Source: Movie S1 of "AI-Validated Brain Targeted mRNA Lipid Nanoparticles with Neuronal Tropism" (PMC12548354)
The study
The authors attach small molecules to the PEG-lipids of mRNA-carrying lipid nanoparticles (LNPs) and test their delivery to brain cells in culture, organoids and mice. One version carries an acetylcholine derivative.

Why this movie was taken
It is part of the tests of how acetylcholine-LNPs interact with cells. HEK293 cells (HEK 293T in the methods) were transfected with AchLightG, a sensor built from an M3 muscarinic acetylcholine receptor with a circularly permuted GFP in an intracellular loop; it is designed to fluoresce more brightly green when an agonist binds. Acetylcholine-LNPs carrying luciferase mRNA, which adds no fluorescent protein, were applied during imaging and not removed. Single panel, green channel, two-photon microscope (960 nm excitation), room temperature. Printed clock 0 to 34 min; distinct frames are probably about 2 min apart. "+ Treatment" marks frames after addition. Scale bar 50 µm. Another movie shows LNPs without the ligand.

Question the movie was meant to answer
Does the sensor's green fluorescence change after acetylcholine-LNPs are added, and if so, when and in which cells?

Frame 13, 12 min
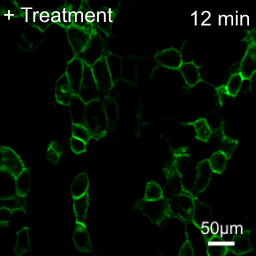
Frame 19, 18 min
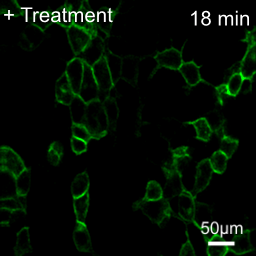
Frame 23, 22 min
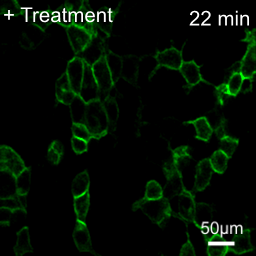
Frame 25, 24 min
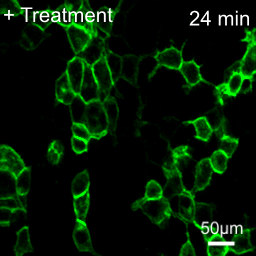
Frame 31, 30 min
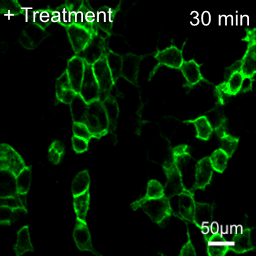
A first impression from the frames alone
AchLightG signal nearly doubles across the field in one frame interval, 14 to 16 min after the treatment mark. Frames: after a slow climb, membrane signal rises about 87% between 22 and 24 min. Cell outlines barely move, no wave or leading edge is visible, and one scaling of the 22 min image predicts most of the 24 min image. Established: free agonist should switch a receptor-based sensor far faster than this lag. Inference: a synchronous late step would need ligand to reach a saturating level everywhere at once, through late mixing, sudden particle destabilisation that frees ligand, or a second or late addition. A change in laser power, gain or display would look the same. This step carries almost the whole apparent effect, so its cause decides what the movie means.

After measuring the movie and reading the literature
Sudden whole-field brightening, possibly from the microscope
About 15 minutes after treatment is marked, the whole field of glowing cells nearly doubles in brightness between two frames; more light really was recorded, but the rise is so even, and three of three hand-picked inner structures share it, that a change in illumination or light collection is somewhat more likely than a sudden receptor response, which this one movie cannot rule out.

What could not be tested comes first: there is no reference fluorophore, laser record or atropine control here, and the raw data were out of reach. The step is seen; its cause is inferred.

The cells carry a green sensor built from a muscarinic receptor, which should brighten at the surface when acetylcholine on the particles binds. Between 22 and 24 minutes, 14-16 minutes after the treatment mark, the masked field mean goes from 11.26 to 21.71, while the other 16 of 17 intervals change by less than 10%. All 74 measurable tiles rise and outlines do not shift. Two details of the first reading need correcting: the slow climb begins before the mark, and the step makes up about 72%, not almost all, of the 0-24 minute rise.

It is not just a change of display or detector gain. Multiplying earlier frames digitally doubles noise variance relative to the mean; the real later frames keep the old relation. More photons arrived. Brighter sensor, stronger excitation and longer collection would all do this.

Two results lean towards the instrument. After allowing for brightness, scatter between tiles is 0.036, like quiet intervals. And 3 of 3 hand-picked structures that appear to lie inside cells step within the range of matched surroundings, whereas 2 of 3 had stayed flat in the earlier climb. Ligand on particles should not reach internal receptors within two minutes (inference). The untargeted movie also shows global jumps up to 24% without ligand.

Several results go the other way. Uncorrected tile scatter at the step is among the highest of all intervals. Two of the three structures lie slightly below the matched median, so a modest membrane excess is possible. An automated search for internal structures found only one, missed the obvious ones, and that one neither lagged in the climb nor stepped fully with the membrane; as a test it failed. The untargeted movie's jumps are smaller and scale differently. And the paper's averages, and its still images from what looks like another field, brighten only with acetylcholine.

The paper describes a delayed onset, not a synchronous step. Its averaged trace rises in stages at other times than this movie. Best judgement: instrument about 50%, receptor response about 33%, cell-wide chemistry such as pH about 12%. The paper's conclusion, which rests on several recordings, is not refuted. But this one movie's largest change should not be read as receptor activation without raw counts or a reference, such as the membrane mCherry used with a similar sensor in PMC12982353.

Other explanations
A. Real receptor activation across the field (late mixing, second addition, freed ligand), about 33%. For: extra photons; sustained plateau; paper's averaged acetylcholine-LNP trace rises late, free acetylcholine reaches about 2.3x, untargeted stays flat; Fig. 5D(i) shows brightening in another-looking field (by eye); possible small membrane excess. Against: 3 of 3 inner structures share most of the step; low corrected scatter; total here about x2.8-3.0, above the plotted 2.3-2.4.
B. Cell-wide or medium change, e.g. pH acting on cpGFP, about 12%. For: would be uniform and compartment-blind. Against: nothing in the passages read points to it; untested.
C. Display rescaling or detector gain, about 3%. Against: noise relation with digital-gain positive control and unchanged level spacing.
D. Focus or stage jump, about 2%. Against: about 0.15 px shift, r 0.98; the same test finds a 4.7 px jump in S2 at 6-8 min. A small axial change was not tested directly.

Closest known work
Nearest: PMC12548354, the source (opened): same kind of recording, reports delayed averaged activation. Left as new: only the single-interval step in S1 and its internal comparison, which are not in its text. PMC12982353 (opened, passages): HEK293T with an M3/cpGFP sensor normalised to membrane mCherry, the reference missing here; no nanoparticles. PMC9559200 (opened, passages): review of cpGFP-in-loop GPCR sensors; no such step in passages read. PMC13676829 (opened, passages): PEG-lipid shedding review, 35% of C14 PEG-lipid lost after 12 h in serum, which does not itself predict a 2-min switch. PMC7318612 (not opened, abstract opening only): two-channel correction of motion artefacts in multiphoton imaging.

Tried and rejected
Display/gain rescale: rejected with digital-gain control. Changed smoothing: noise autocorrelation about 0.44-0.55 before and after. Lateral movement: rejected. Splicing: only regular frame pairing. Travelling front: residual correlation with x 0.16, y -0.16. Early responders stepping more: r 0.05. Core/rim ratios discarded: dim cores biased upward by black clipping. Automated internal-peak test: 1 peak only, misses the visible spot, so inconclusive. Literature searches found no paper reporting such a step.

